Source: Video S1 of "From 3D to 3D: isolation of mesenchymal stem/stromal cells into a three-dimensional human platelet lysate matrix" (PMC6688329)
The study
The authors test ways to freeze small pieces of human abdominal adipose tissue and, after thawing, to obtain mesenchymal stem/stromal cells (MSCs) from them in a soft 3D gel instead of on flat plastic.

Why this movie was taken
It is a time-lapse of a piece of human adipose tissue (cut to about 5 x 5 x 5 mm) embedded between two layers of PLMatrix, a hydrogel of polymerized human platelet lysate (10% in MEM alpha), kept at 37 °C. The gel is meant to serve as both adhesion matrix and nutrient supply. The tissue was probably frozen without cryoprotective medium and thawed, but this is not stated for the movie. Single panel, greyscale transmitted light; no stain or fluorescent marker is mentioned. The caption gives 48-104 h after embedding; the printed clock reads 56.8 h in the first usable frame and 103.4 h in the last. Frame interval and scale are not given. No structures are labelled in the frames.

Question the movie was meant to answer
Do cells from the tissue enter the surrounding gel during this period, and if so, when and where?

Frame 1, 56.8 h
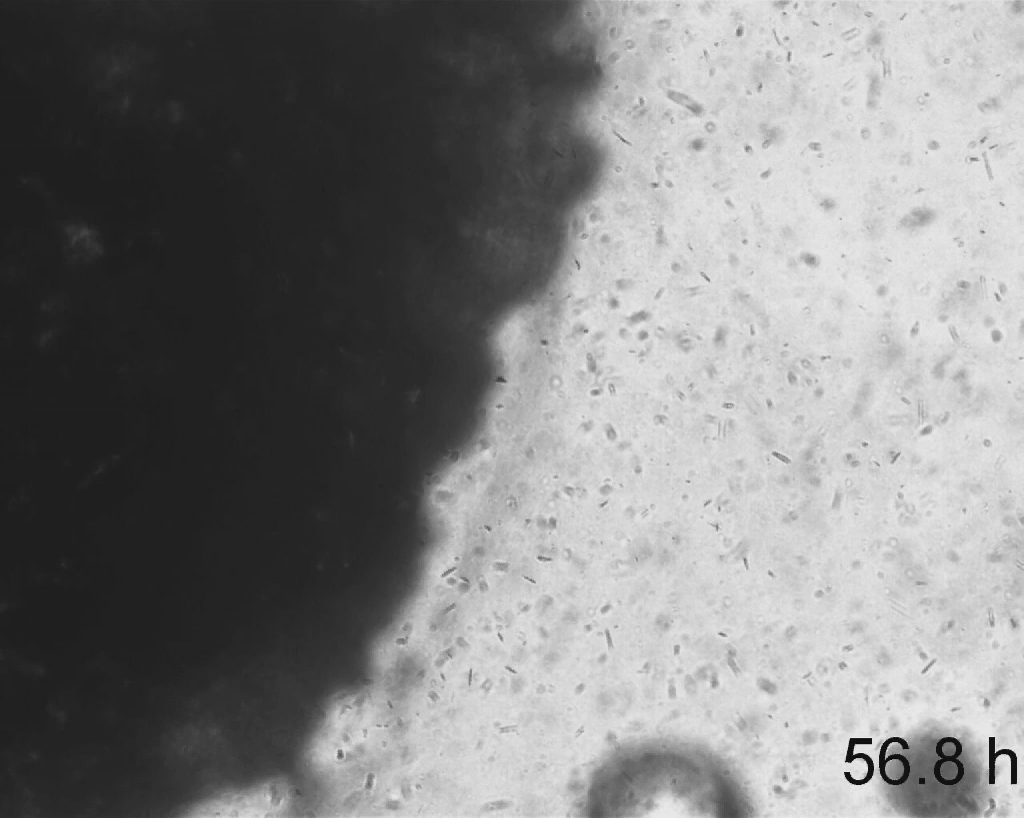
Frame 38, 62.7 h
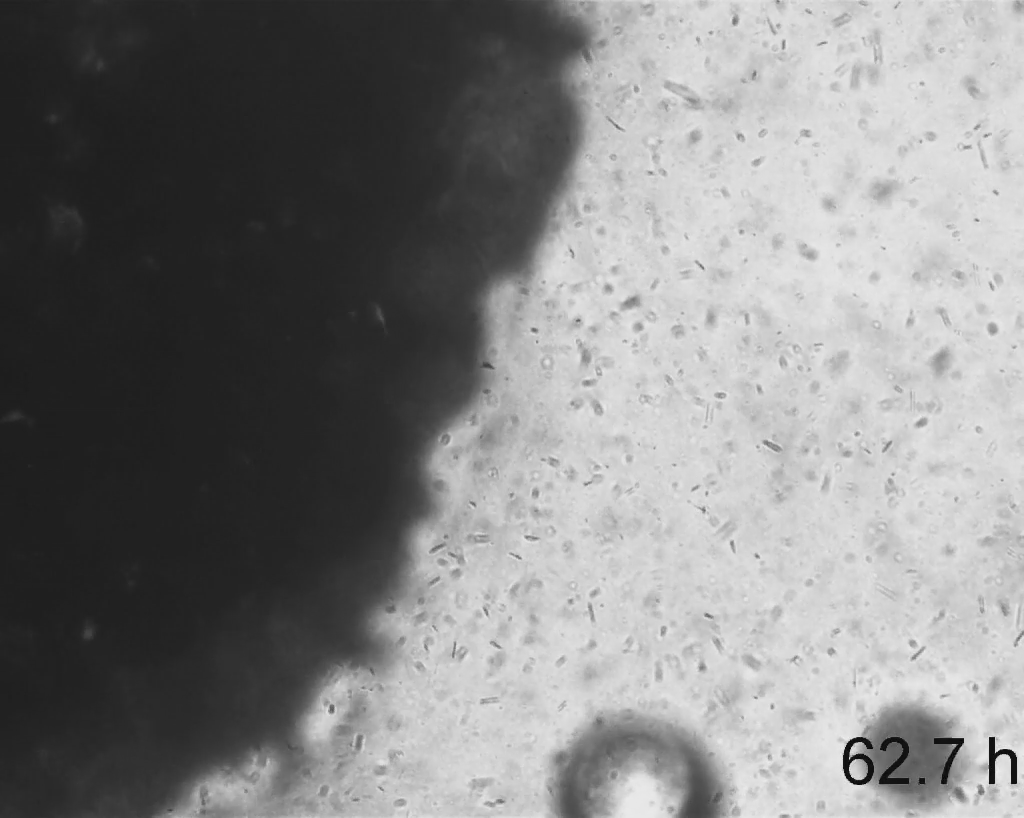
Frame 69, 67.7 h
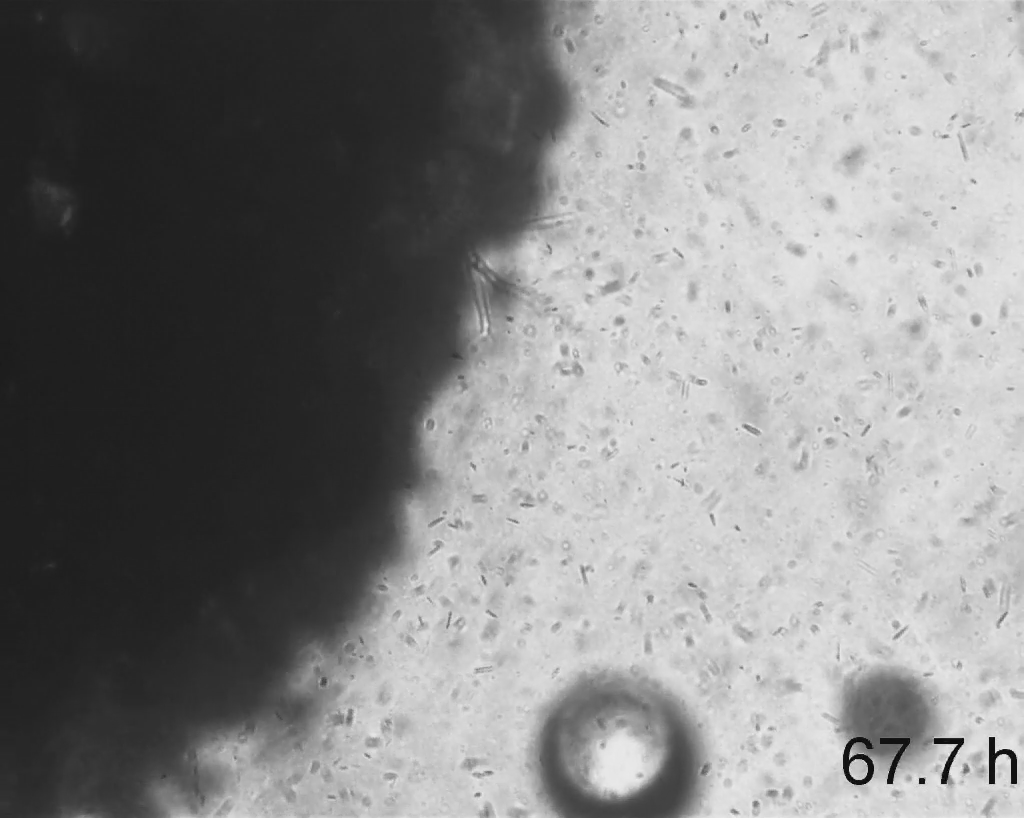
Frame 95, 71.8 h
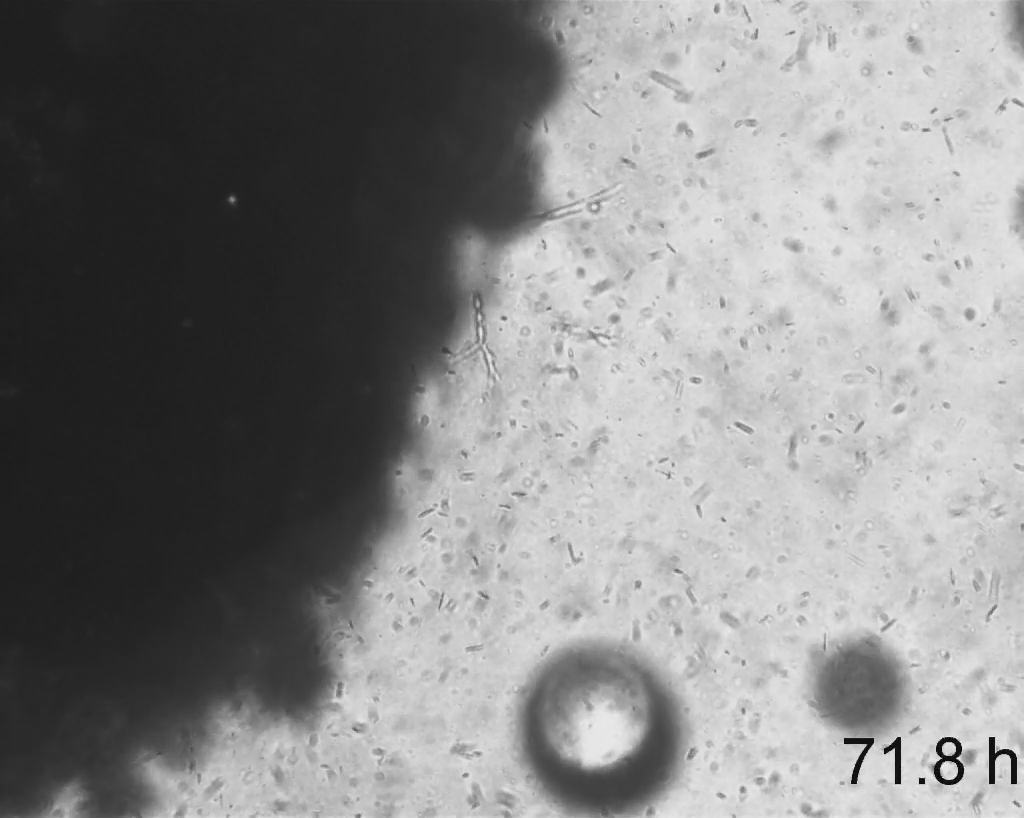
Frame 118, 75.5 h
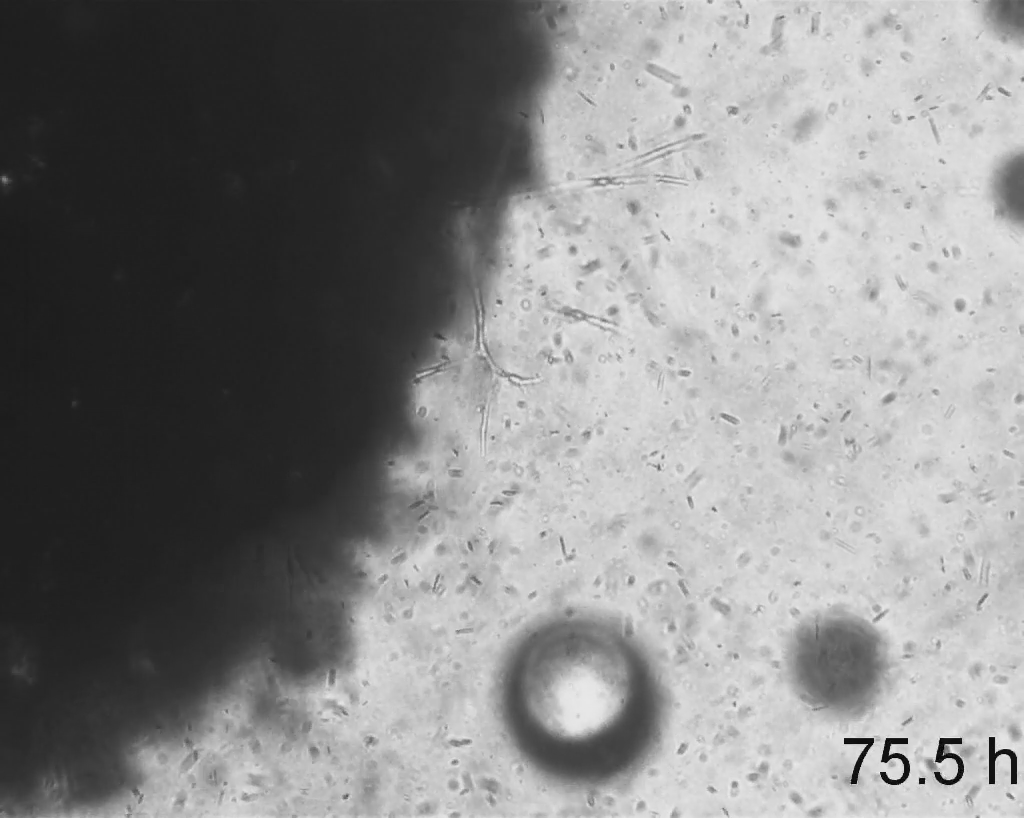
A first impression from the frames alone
The droplets converge on the tissue and on each other faster than nearby gel inclusions drift. Seen: the gap between the large droplet and the margin shrinks from more than a droplet diameter to almost nothing. The spacing between the two droplets falls to a little over half its starting value. Rods and plates near the large droplet move much less over the same intervals, for example 81.9-91.7 h. The notes treated the field as drifting together without compaction, and the droplets do not fit that reading. Inference: cells in an unseen plane may be pulling on gel that carries the droplets, or the droplets may lie in a softer or fluid layer that flows toward the tissue. Established: stromal cells contract fibrin gels. Flotation, tilt or tissue rotation could mimic this.

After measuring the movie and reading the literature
Droplets near fat tissue move in faster
In one movie, three of three tracked droplets, and one blurred non-round speck, moved about twice as far or more towards a piece of human fat as the sharply focused gel around them; gel at another depth may be drawn in more strongly, but neither depth nor cause was tested.

Depth, dead tissue, blocked myosin and a second movie could not be tested, so the cause of what follows is open.

A piece of human fat sits in soft platelet-lysate gel containing small rods and round droplets. The first reader noticed two droplets closing on the tissue, and on each other, faster than nearby rods. Measurement confirms it and adds a third: 3 of 3 trackable droplets exceed the gel beside them. From 56.8 to 100.9 h the focused gel moved about 180 px up and left, the large droplet about 390 and the small one about 480. Spacing of that pair fell from 274 to 161 px, while gel points starting at the same places kept their spacing. The large droplet's gap to the margin fell from 258 to 10 px, partly because emerging cells darken the margin.

The droplets do not attract each other. Both go towards the tissue and the outer one catches up, mainly at 78-86 h. Frames are continuous, droplet size is nearly constant and in-plane rotation is under one degree.

One non-droplet object matters. A blurred, irregular speck moved about (-207,-158) px in frames 1-169, when the median inclusion moved about (-72,-74) and the small droplet about (-214,-166). So the excess is not confined to droplets. But it is one clear speck among more than 130 checked tracks per interval. At most 4 of 132 tracks reach half the small droplet's excess in its fast phase, and fast and slow outliers are similar in number. Blur does not predict speed, and most blurred texture moves with the focused gel. A general depth gradient is therefore not shown.

I give about 50% to gel at another depth being drawn in further, carrying these objects; about 25% to a fluid or surface layer; and about 15% to tissue tilt. Contraction by stromal cells would be the ordinary cause of the first, but the excess begins before cells are obvious in the focused plane. Unseen cells or contraction of the tissue itself could explain that. Blurred material touches the large droplet from about 83-85 h and may pull it later.

The paper infers remodelling from histology and reports no gel displacement; Figs 1-3, S1 and S2 do not plot it. The nearest opened paper, PMC4739727, already shows fibroblast explants displacing fibrin in plane and through its thickness; spheroids also draw matrix in before invasion. What remains new is the setting only. Beads at known depths would settle it.

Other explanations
1. Droplets and debris lying on a gel surface or in a fluid film between the two gel layers, carried by flow or capillarity (about 25%). For: two gel layers exist; a thin layer would explain why only 3 droplets and 1 clear speck move fast. Against: A moves away from B, so no mutual attraction; slow, directed motion. The speck argues against a force on round droplets only, not against a carrying layer. 
2. Tissue tilting or rolling, shearing gel at other depths (about 15%). For: tissue outline changes and the whole field drifts. Against: in-plane rotation under 1 degree and small focused strain (du/dx -0.02, dv/dy -0.07), but neither tests out-of-plane tilt; A-B shortening by 41% needs strain or different depths. Not excluded. 
3. Stage drift, focus parallax or rigid rotation (under 5%). Local gel was subtracted; droplet radii nearly constant apart from B at frame 1 under the clock. 
4. Direct pulling by cells touching droplets (about 5% as sole cause). For: blurred material bridges margin and A from about 83-85 h. Against: A and B exceed gel by about 39-40 px before 71.5 h, and no contact is seen on B during its fastest phase; unseen contact remains possible.

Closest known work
Nearest: PMC4739727 (passages opened). Fibroblast explants on fibrin gels; tracked microspheres show large displacements in plane and through the thickness, with refocusing needed. Same: explant-driven fibrin deformation. Differs: pellets on top of gel, beads, known boundary conditions. Left as new: only the setting (adipose piece inside platelet-lysate gel) and the unequal motion of a few inclusions, cause untested.
PMC4896628 (passages opened): cancer spheroids pull collagen inward before and during invasion; bead validated. PMC11069407 (passages opened): collagen contracts towards spheroids before migration, partly by surface tension. Both differ in cells and matrix.
PMC9916739 (passages opened): platelet-lysate fibrin gel with adipose stromal cells; in vivo shrinkage as resorption. PMC11675469 (word search, no match).
Searches found no adipose explant report of this in platelet-lysate gel other than the source paper.

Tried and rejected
First template tracker for A stuck at the frame edge; replaced by circle fitting. Intermediate-speed coarse layer near A was not supported by the masked repeat and was dropped. My earlier claim that inclusions show a continuous graded excess was withdrawn: with forward-backward checks fast and slow tails are similar in most intervals, and unchecked tracks had slow outliers as large as the fast ones (to -50 and -67 px). Mutual attraction rejected. Blurrier inclusions moving faster: not found. In-plane rotation rejected. Row-wise margin positions are noisy late.

